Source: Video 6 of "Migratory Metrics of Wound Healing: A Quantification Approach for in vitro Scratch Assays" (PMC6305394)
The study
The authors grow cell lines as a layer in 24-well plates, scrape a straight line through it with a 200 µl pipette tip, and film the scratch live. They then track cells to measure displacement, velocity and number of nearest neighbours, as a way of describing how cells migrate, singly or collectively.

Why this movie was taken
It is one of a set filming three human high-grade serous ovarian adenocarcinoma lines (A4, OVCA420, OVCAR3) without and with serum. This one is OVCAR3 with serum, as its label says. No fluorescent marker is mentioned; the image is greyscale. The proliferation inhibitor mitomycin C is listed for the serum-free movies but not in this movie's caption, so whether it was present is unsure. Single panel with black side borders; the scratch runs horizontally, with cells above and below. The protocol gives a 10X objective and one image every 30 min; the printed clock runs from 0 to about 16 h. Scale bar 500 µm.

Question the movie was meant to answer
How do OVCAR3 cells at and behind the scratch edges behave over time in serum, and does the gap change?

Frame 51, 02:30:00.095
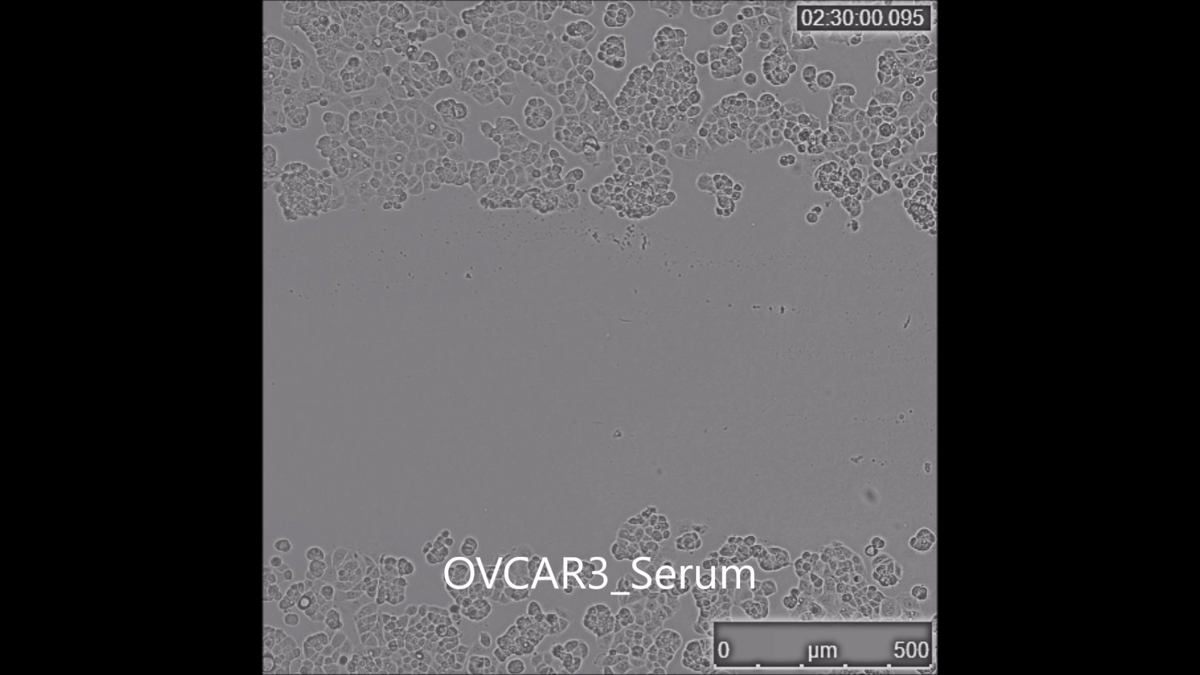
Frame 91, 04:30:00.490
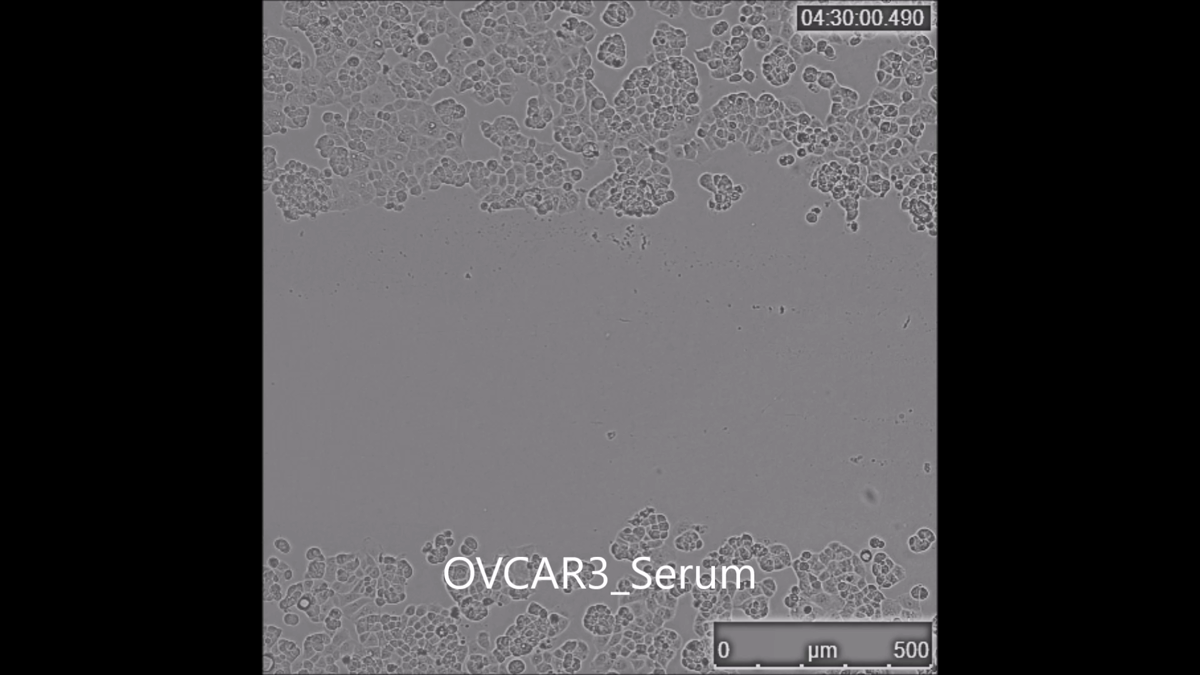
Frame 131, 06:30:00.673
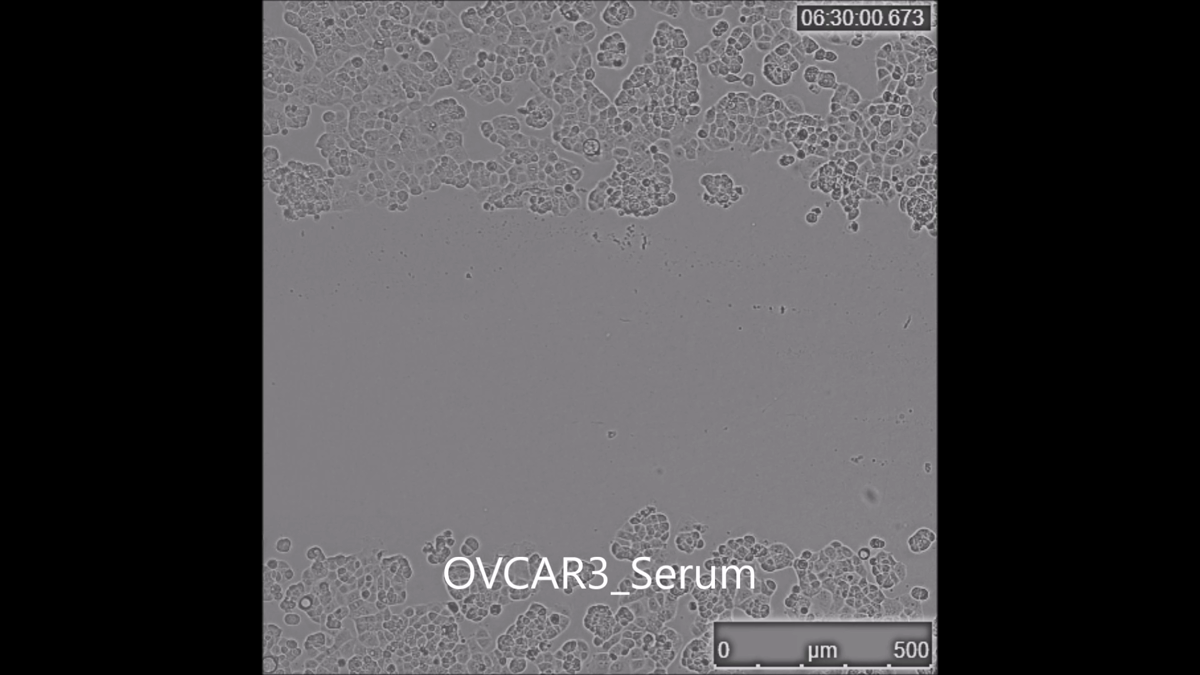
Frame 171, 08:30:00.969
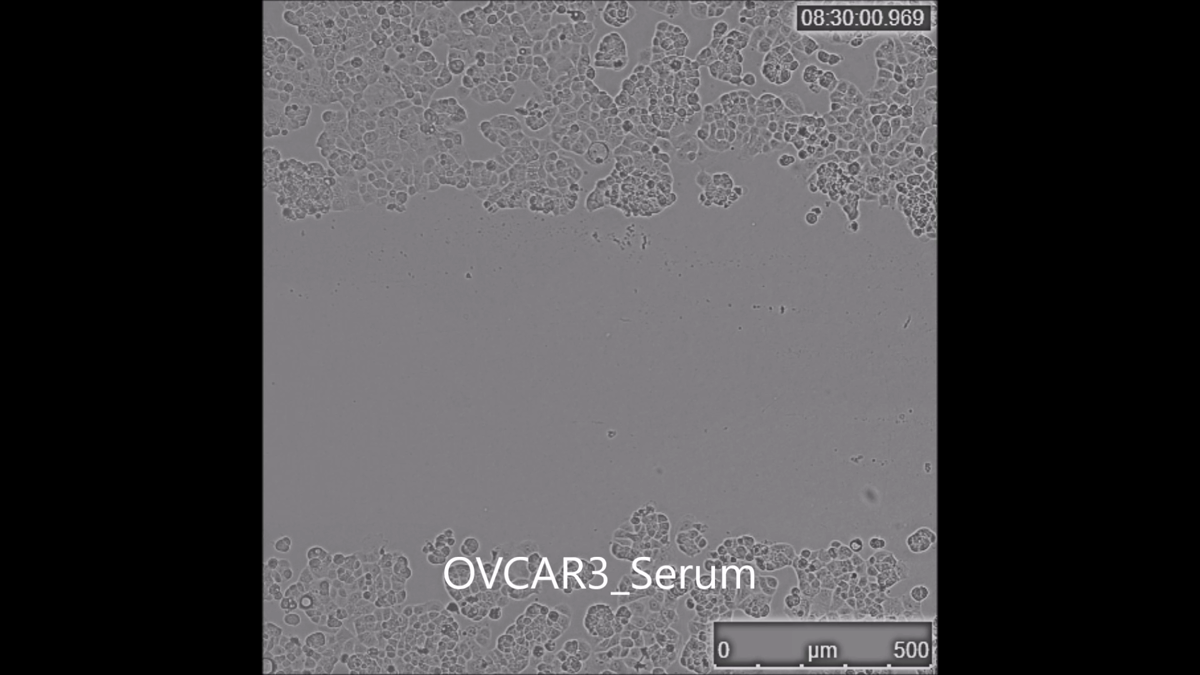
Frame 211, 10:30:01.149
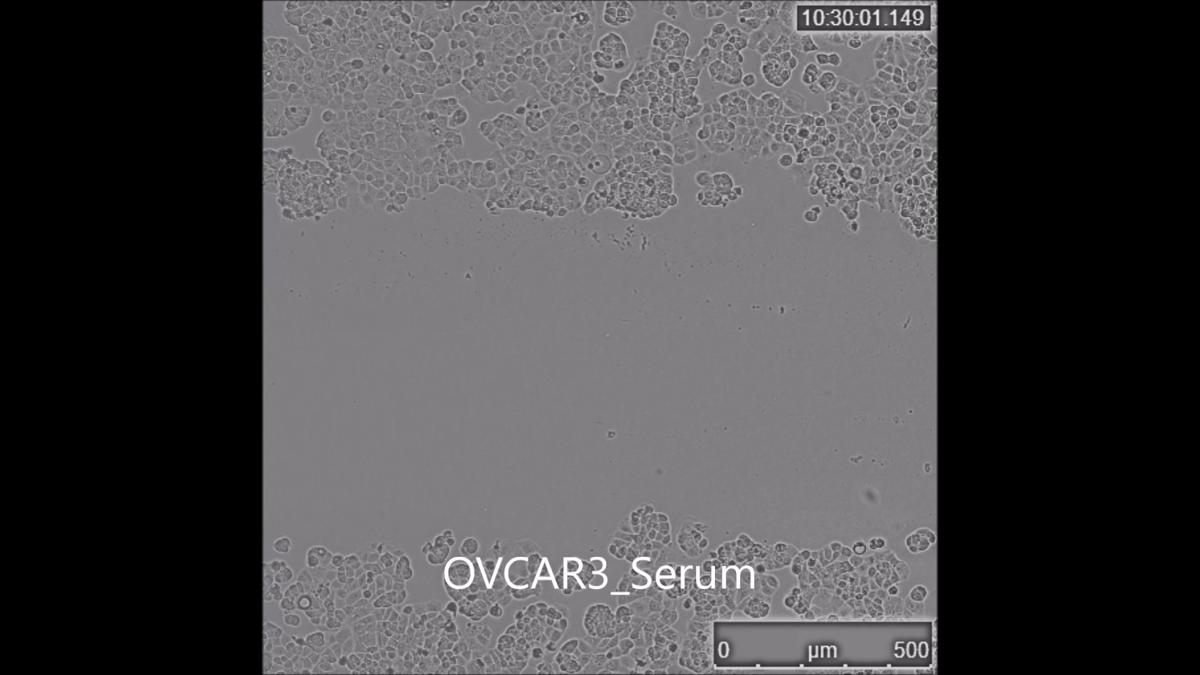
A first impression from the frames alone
OVCAR3 cells fill internal pockets but stall at the scratch. Seen: pockets behind the upper edge shrink, and flat cells take over the notch and bay beside the large heap, while both wound edges hold nearly the same line and static debris just in front of the large heap is never reached. Cells in the same dish and serum can therefore spread, but do so only where neighbours are close or the surface was probably less scraped. Inference: either scraping removed matrix this line needs, or spreading needs contact or tension from neighbours on more than one side. Division and crowding inside the layer could also fill pockets without migration. This is more informative than simply calling the line non-migratory.

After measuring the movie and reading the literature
Small holes close; the wide scratch barely moves
Cancer cells seem to fill small holes in their layer while refusing to enter a wide scratch, but in this dish the scratch edge creeps forward by about half a cell width in 15 hours, which could close most narrow holes yet goes unnoticed on a 750-µm scratch.

What cannot be tested here comes first. No movie has a matrix stain, a barrier insert, an actin marker or a verified division block, and there is one dish per condition. The first reader's causes, lost matrix or a need for neighbours on several sides, are therefore open as contributors; what can be checked is whether the contrast requires them.

The contrast is visible. The layer starts as compact islands with bare ground between them and ends as a nearly continuous sheet. Of 27 larger pockets, 17 close by at least 90%, while 98% of the scratch proper stays free. Drift is negligible.

But the scratch edge is not stalled. Across 75 segments it advances 9 µm on average (7-11). About four in ten segments move less than 5 µm, and some at the upper right move 32-49 µm. The measurement recovers imposed advances of 5-25 µm. Nine micrometres is invisible on a scratch of some 750 µm; a pocket whose middle lies 15-43 µm from several edges loses most of its area. Newly covered area per edge length is 9.9 µm at the wound and 8.8 µm at pockets, which run out of space. Allowing for that, it is 9.5 against 13.8 µm.

I dealt the wound's own advances at random to pocket edges. At 16 h this predicts 64±7% filling against 72% seen; with shorter edge blocks, 82±6%. Bays fit as well (61±9% predicted, 65% seen). Against my reading, pockets exceed the long-block prediction at all four times, most clearly at 8 h (43% against 27-39%), and in three of four segmentation settings at 16 h. A small pocket advantage in this dish is not excluded.

It does not recur: 0 of 2 other OVCAR3 movies show an excess (serum-free 51% against 55±8%; TGFbeta 62% against 82±6%). The TGFbeta shortfall also shows that the null is no general law. Within the movie, filling follows pocket size and not nearness to the scratch (27 pockets).

Division is unlikely to be the sole cause, since pockets shrink in both mitomycin-C films, though the crude count rises about 12% in serum.

The paper reports passive collective behaviour without discussing pockets. Weak scratch closure of this line is already published. The paper's plotted serum wounds reach about 65%; this film reaches 95%. What remains is a caution: divide area filled by edge length before saying that cells prefer one gap.

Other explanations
1. Scraped surface is less permissive (about 15% as a material contributor; untested). For: bay pixels covered more than wound pixels at 6-12 µm (0.66 vs 0.33); fewer specks in the bay (patchy); long-block excess. Against: bays fit the null made from wound advances (0.65 vs 0.61±0.09); upper-right scratch edge moved 32-49 µm; pockets near the scratch fill no less (27 pockets); in TGFbeta the scratch edge moved 13.2 µm against 11.5 µm for pockets at 12 h.
2. Concave or multi-sided contact/tension (about 15%; untested). For: 1.45 ratio, 8 h excess; known in other epithelia. Against: no excess in 0.5-16 h serum-free or 0.5-12 h TGFbeta.
3. Division or crowding alone (about 5%). Against: pockets also shrink in both mitomycin-C OVCAR3 movies (8 of 15; 12 of 26 closed by 90%), but drug effect was not verified. In serum, division may contribute.
4. Segmentation/halo artefact as the whole effect (<3%): visible by eye; thresholds do shift the null comparison.

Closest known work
Nearest, PMC4180856 (opened): NIH-OVCAR3 scratch in 1% FBS mostly cell-free at 72 h, 'low spontaneous migrating capacity'; TGFbeta raises closure. Same line and weak closure; left as new only the side-by-side measurement of internal pockets and wound edge, in full serum, in one dish.
PMC4510701 (opened): edge velocity depends on local curvature, concave faster; damage-free gaps in other cells, no scratch beside them.
PMC4208362 (opened): short-time front position cannot by itself separate motility from proliferation; 3T3 cells, no pockets.
PMC5739469 (opened): removable barrier leaves fibronectin coating intact; relevant to a future test only.
PMC4309897 and PMC12527913 (abstracts only): closure over non-adherent gaps; curvature and closure mode.

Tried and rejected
Percent area filled as evidence of choice: mostly reports gap width. Coverage at matched distance to nearest edge: looks pocket-specific, confounded by several edges, hence the null. First null: ignored wound sampling error and assumed one block length; repeated with resampling and shorter blocks, which moves the prediction from below to above observation. TGFbeta last frame: late dust inflates wound advance; 12 h used. One script returned nothing, one crashed; rerun. Speck density as a map of the scraped band: too patchy. Texture gap area for A4/OVCA420: noisy, not relied on. Wound edge split by local curvature or by heaped versus flat cells: not run.

